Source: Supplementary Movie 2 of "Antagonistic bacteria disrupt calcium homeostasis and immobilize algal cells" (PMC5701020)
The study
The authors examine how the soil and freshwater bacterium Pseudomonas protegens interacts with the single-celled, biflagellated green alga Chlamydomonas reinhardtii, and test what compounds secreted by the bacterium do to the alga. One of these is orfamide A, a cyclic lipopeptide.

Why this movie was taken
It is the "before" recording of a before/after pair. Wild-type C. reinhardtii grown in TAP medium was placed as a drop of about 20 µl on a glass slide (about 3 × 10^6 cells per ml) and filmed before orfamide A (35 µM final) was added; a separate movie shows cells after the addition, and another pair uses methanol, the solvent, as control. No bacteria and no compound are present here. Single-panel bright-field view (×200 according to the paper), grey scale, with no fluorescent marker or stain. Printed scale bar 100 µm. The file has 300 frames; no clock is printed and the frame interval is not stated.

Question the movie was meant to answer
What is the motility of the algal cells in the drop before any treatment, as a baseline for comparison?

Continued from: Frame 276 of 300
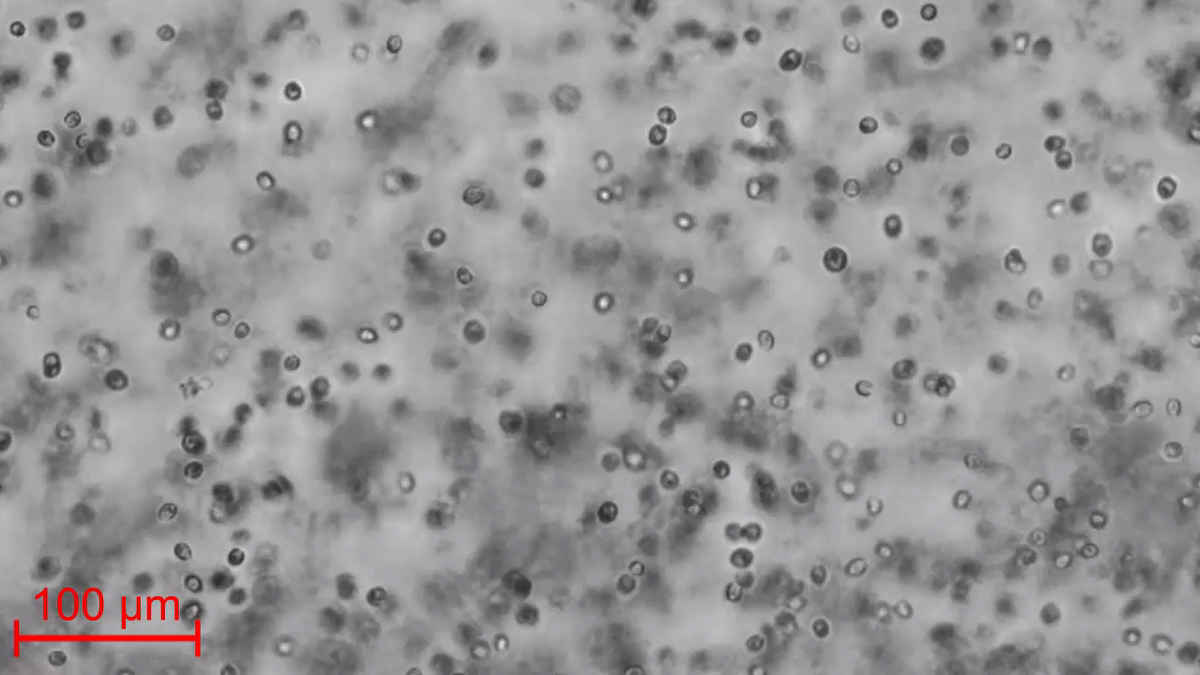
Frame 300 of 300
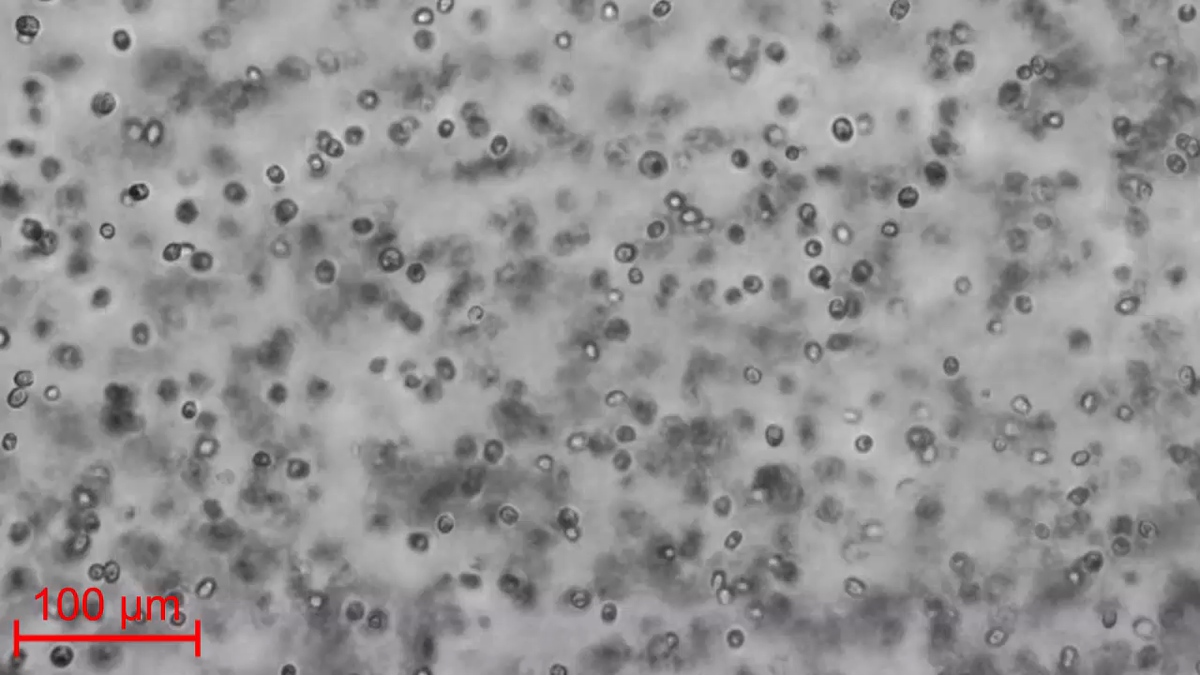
The algae are still swimming when the recording ends, at a median of about 17 µm per frame relative to the medium and with no decline across it. The background drift has eased to about 2–3 µm per frame, yet the swimmers have not slowed with it, so their motion is their own. A stack of several touching cells at the lower centre is no longer recognisable a few frames later, although drift would have carried it only about 10 µm, intact and still in view.

One knot of cells right of centre in the lower half behaves differently. Several cells stay gathered there from before frame 290 to the end, creeping with the drift while their arrangement keeps changing. It may mix a few non-swimmers with swimmers passing through. Cells end intact and mostly single, and the lower half remains more crowded than at the start.

The baseline is a suspension in which almost all sharp cells swim and only a few per cent drift passively. Absolute speed stays unknown without the frame interval. If a treatment stopped the flagella, by deflagellation or by halting their beat, cells should keep their neighbours, drift together and probably sink. The solvent control would be needed to attribute that to orfamide A.

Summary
Each Chlamydomonas cell swims by beating two flagella, known from other work to be dynein-driven and calcium-regulated; here they are too thin to resolve, so motility is read from displacement. From frame 1 to 300 the untreated population keeps swimming. In single-frame steps many cells can be followed; they move relative to the medium at a median of about 13 µm per frame in the first interval and 14–17 later, on headings spread evenly in all directions. The slightly lower first value is not clearly biological. Steps are uneven in time, every third being about half as long. One alga swims almost straight for about 90 µm between frames 144 and 152.

The medium or slide also drifts, slowly at first and mostly at 2–5 µm per frame later. A few per cent of sharp cells only drift, keeping their spacing, and are probably immotile. Tight groups mostly disperse (frames 130, 190), though one out-of-focus mass persists over frames 1–37 and one changing knot of cells over the last 16 frames. Cells stay intact and mostly single. The view becomes more crowded, by roughly a quarter to a third, over the first 150 frames.

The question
Before treatment, the drop holds an actively swimming suspension whose cells move independently, without slowing. The movie answers the question well as a relative baseline: swimmers outrun the drift several-fold throughout, and only about 2–5% of sharp cells behave passively, most of them early, some of which are debris. The best evidence is the single alga of frames 144–152, the isotropic headings, and cells leaving the drifting clump before frame 276. Speed in µm/s cannot be given because the frame interval is unknown, and cells that turn, leave focus or stay blurred could not be followed. Nothing here shows what orfamide A does.

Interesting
A few intact-looking cells do not swim in an otherwise motile culture. They may be dividing cells without flagella, paused or dead; that they are passive is well supported, the reason is not. Imaging flagella at higher magnification in synchronised cultures would tell, and matters because such cells could respond differently to a lipopeptide.

Swimmers may gather near the focal plane. More cells look sharp than 3 × 10^6 per ml predicts, and crowding grows over the first half of the movie. Surface contact, upward swimming or phototaxis could cause this, though the isotropic headings speak against strong phototaxis within the plane; confidence is low to moderate. Counts through depth, under red light and with immotile flagellar mutants, would test it.

Crowding also shifts, from an excess on the left early to an excess in the lower half later, while the medium drifts mostly down the field. Bioconvection, in which swimmers drive fluid circulation, could do this. Drift is well supported, its cause is not: evaporation or slide movement fits equally well. Tracer beads in drops with and without motile cells, sealed against evaporation, would separate these.

